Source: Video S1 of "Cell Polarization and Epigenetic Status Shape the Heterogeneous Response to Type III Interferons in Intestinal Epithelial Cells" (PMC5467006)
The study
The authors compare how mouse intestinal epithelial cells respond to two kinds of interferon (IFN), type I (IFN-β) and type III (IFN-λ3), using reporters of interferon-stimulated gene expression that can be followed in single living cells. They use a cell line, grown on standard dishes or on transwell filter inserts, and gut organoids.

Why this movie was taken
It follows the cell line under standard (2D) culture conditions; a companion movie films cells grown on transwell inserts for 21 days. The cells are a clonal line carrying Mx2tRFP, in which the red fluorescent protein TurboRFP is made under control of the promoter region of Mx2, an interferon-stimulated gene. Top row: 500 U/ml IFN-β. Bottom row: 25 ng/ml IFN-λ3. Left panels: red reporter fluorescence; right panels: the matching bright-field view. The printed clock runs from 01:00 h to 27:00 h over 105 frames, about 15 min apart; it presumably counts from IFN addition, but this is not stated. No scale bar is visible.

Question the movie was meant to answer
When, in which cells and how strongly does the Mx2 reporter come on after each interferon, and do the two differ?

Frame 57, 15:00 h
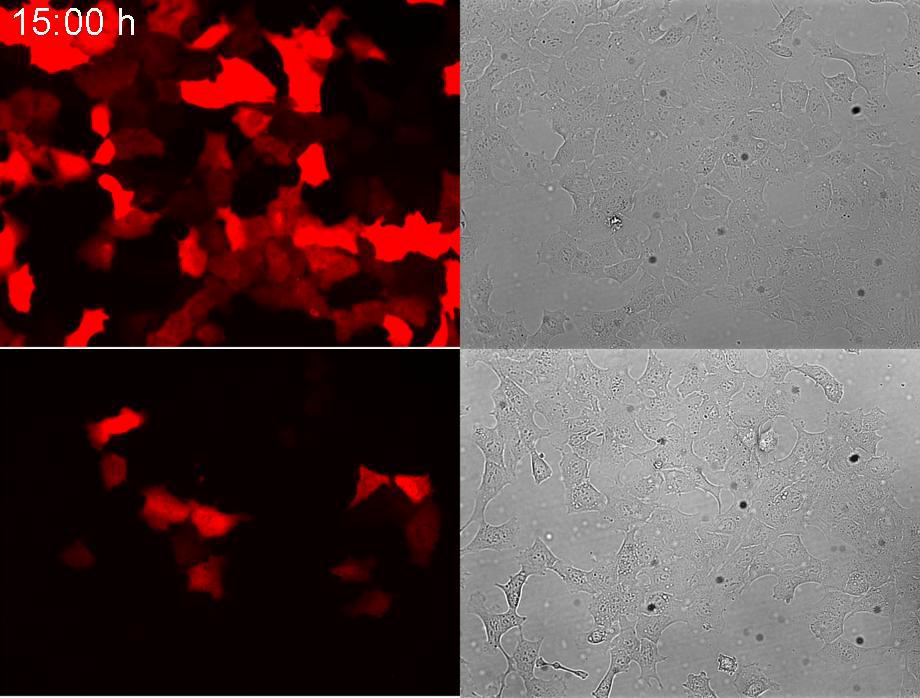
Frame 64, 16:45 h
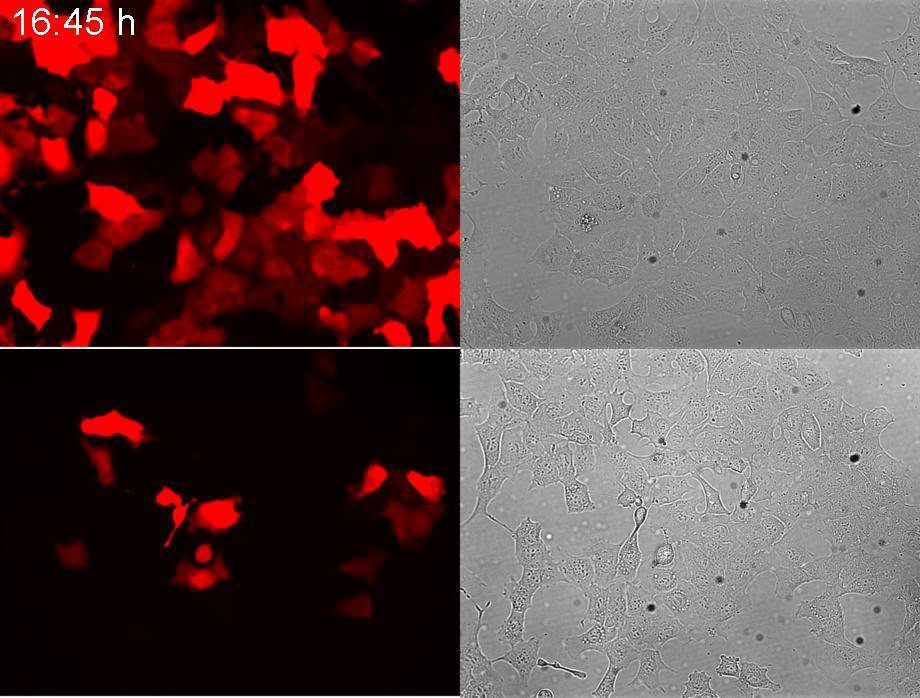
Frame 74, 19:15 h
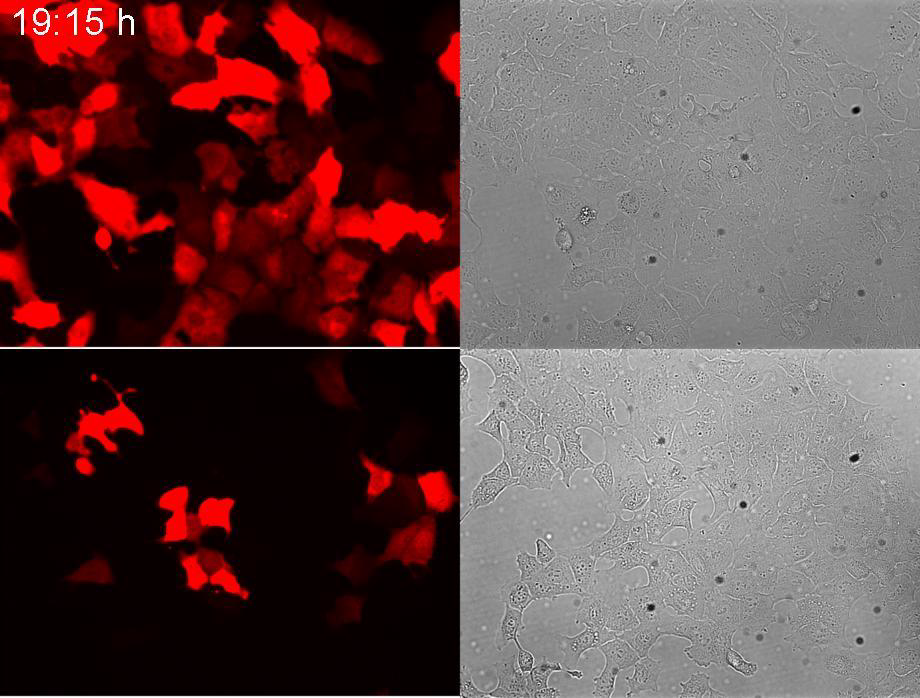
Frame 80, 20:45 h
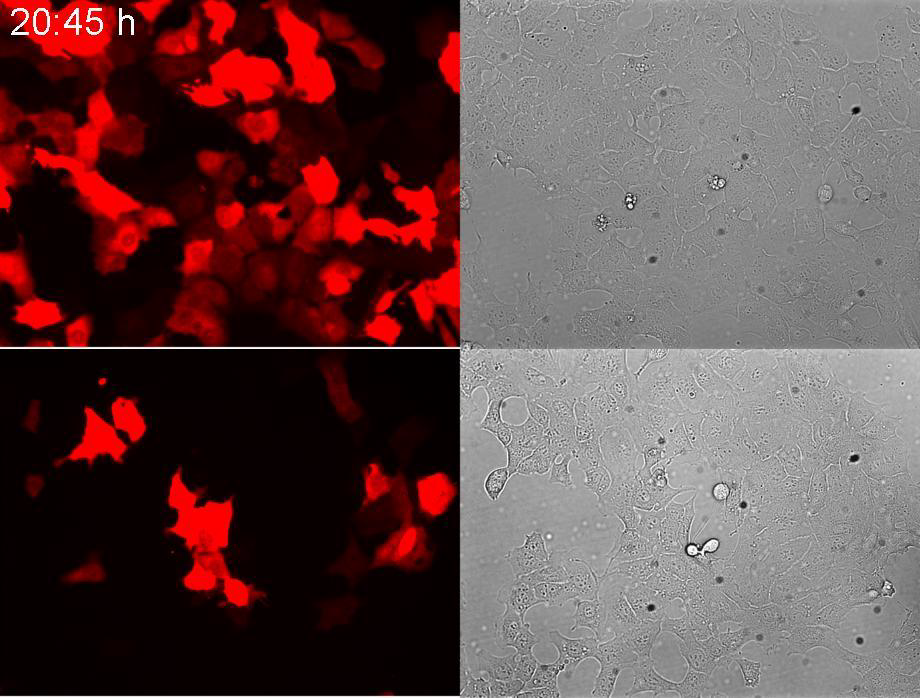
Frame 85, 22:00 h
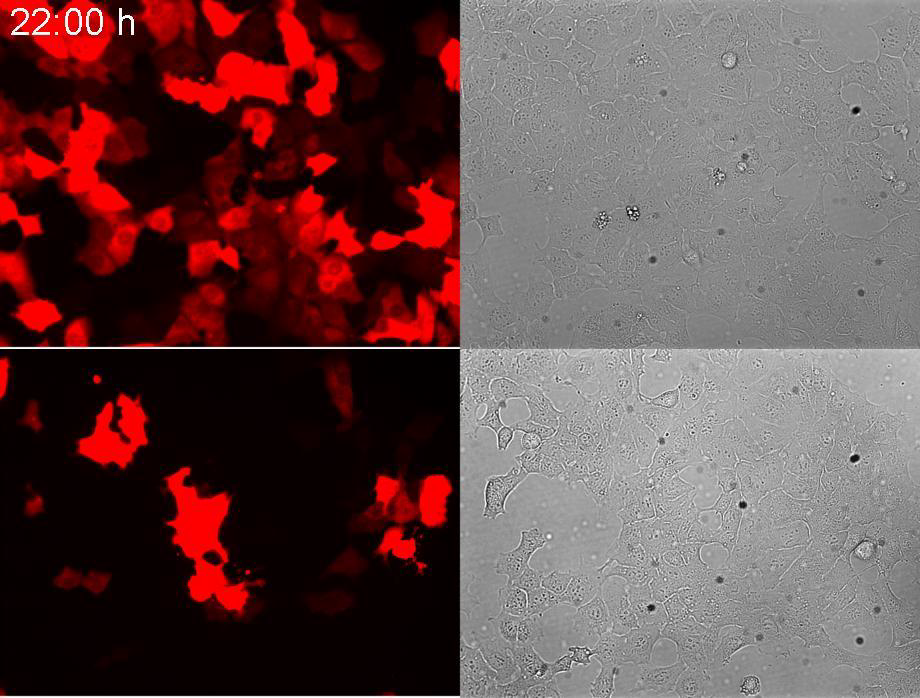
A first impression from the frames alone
Moderate IFN-β responders seem to plateau and then fade, while dim IFN-λ3 responders are still gaining. Seen: the lower-central IFN-β group is moderately bright around 13:30-15:45 and visibly dimmer at 26:15-27:00. These cells are below display saturation, so the loss is not hidden by clipping. Over the last two hours several IFN-λ3 cells still gain label. Established: USP18 induced by interferon dampens type I signalling much more than type III signalling. Inference: Mx2 promoter output may have slowed or stopped in moderate IFN-β cells, so TurboRFP is diluted by division and spreading, while IFN-λ3 output persists. The notes describe IFN-β as persistent and do not follow this decline. Thinning of a spreading sheet, focus drift or replacement by dimmer cells could also explain it.

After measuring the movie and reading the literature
IFN-β reporter levels off while IFN-λ climbs
In one field of each treatment, the interferon-β reporter nearly stops rising at about 13 hours while the interferon-λ field keeps brightening, which the authors already report with a luciferase assay; two interferon-λ cell lineages also stalled.

What fails comes first. The tests that would separate promoter shut-off from dilution (unclipped data, lineage sums in the IFN-β sheet, nascent RNA, restimulation, USP18 loss) cannot be run on this movie, and several measurements go against the first reader's contrast.

The IFN-β field switched on within a few hours and then levelled off. Its mean red signal rose 2.7-fold between frames 25 and 49 but only about a fifth more over the next 14 hours. The 75th percentile, below display saturation, rose from 22 to 103 and then stayed between 103 and 131. Of two separable IFN-β cells, one was flat to slightly lower; the other gained late and then partly fell back. So the plateau holds for the field, and not for every cell.

The fade is weak. The lower-central group is a spreading, dividing sheet in which cells change places. Of four boxes drawn over it, two end lower, one is flat and one ends higher, and all brighten again around 22-23 h. Dim IFN-β areas still gain label. I read the late dimming mostly as thinning and exchange.

The IFN-λ3 field does keep gaining, more than sixfold from frame 49 to the end. Many of the late dim cells had only just switched on, so they show late onset as much as lasting signalling. Both IFN-λ3 lineages that I tracked came on by 07:30, stopped gaining by about 12:45 and then lost label, one of them by a quarter before it divided. They were chosen as dim cells from about nine early responders; others visibly saturate. For at least these two, the first reader's refuting condition is met.

The general contrast is in the paper: IFN-β luciferase peaks at 6-9 h and falls to half by 48 h, while IFN-λ3 climbs to 48 h. Single-cell curves bend over in IFN-β, and a few IFN-λ3 curves plateau. pSTAT1 declines with both. PMC6287881 later described the same transient-versus-sustained contrast in human intestinal cells.

USP18 is untested, and in human cells its feedback removes IFN-α responses but largely spares IFN-β and IFN-λ (PMC3136508). In the transwell movie the order reverses: IFN-β still rises and IFN-λ3 falls after 14 h.

Verdict: field plateau confirmed in one field, fade not clean, mechanism untested, finding already in the source paper. What is left is two stalled IFN-λ3 lineages.

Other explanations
1. Thinning and cell exchange in a spreading, dividing sheet account for most of the apparent fade of the lower-central group. For: box-dependent, non-monotonic medians (2 of 4 boxes fall) and visible spreading and replacement. Against: does not explain the field-level plateau. About 70%.
2. Onset asynchrony, rather than lasting signalling, explains the rising dim IFN-λ3 cells. For: those cells appear only at frames 52-95; authors give 6-14 h onsets; 2 of 2 tracked early lineages stall. Against: other early IFN-λ3 cells reach saturation (by eye). About 60% as a main contributor.
3. USP18 dampens IFN-β more than IFN-λ. Untested. Against: in human cells USP18 feedback desensitises to IFN-α and leaves IFN-β and IFN-λ nearly intact (PMC3136508). About 15%.
4. Photobleaching or focus drift. Against: dim areas gain in both fields; bright-field sharpness does not fall late (36 to 34 in the IFN-β field, frames 97-105), though that is a different channel. No bleaching control exists, so a share in the slow loss of the two IFN-λ3 lineages stays open. About 10% as the main cause.
5. Display clipping. It hides gains in saturated cells and flattens the field mean; the 75th percentile and the tracked cells are mostly below it. Rows may be scaled differently (background 2 against 8), so absolute slopes are not compared.

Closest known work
Nearest: PMC5467006 (source, opened). Same cells and same contrast, with luciferase to 48 h and TurboRFP curves; it does not sum lineages through division. Left as new: only the lineage-summed stall of two IFN-λ3 cells.
PMC6287881 (opened in passages): human intestinal cells and colon organoids; type I ISG response fast and transient, type III slower and sustained, modelled as mainly faster IFNAR inactivation. Same contrast; differs in species and bulk mRNA readout.
PMC3136508 (opened in passages): USP18 desensitises to IFN-α but leaves IFN-β and IFN-λ nearly intact; weakens the first reader's mechanism. Differs: human cells, restimulation after rest rather than continuous exposure.
PMC7500952 (opened in passages): single-cell IFN-α imaging in HeLa with delayed, cell-cycle-gated USP18 feedback; no IFN-λ.
PMC5650613 and PMC4380495: seen in search only, not opened.

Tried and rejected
First seeded gradient watershed on IFN-λ3 lineages collapsed to seed size in several frames and was replaced. Block-by-position ratios over frames 52-104 (IFN-β 60-150 blocks 0.72, IFN-λ3 1.54) favour the first reader, but cells move between blocks and regression to the mean is built in, and shorter intervals are mixed, so I did not rely on them. Lineage tracking inside the confluent IFN-β sheet was not attempted because borders are lost; only two distinct cells were followed. Comparing absolute slopes between rows was rejected because display scaling may differ.

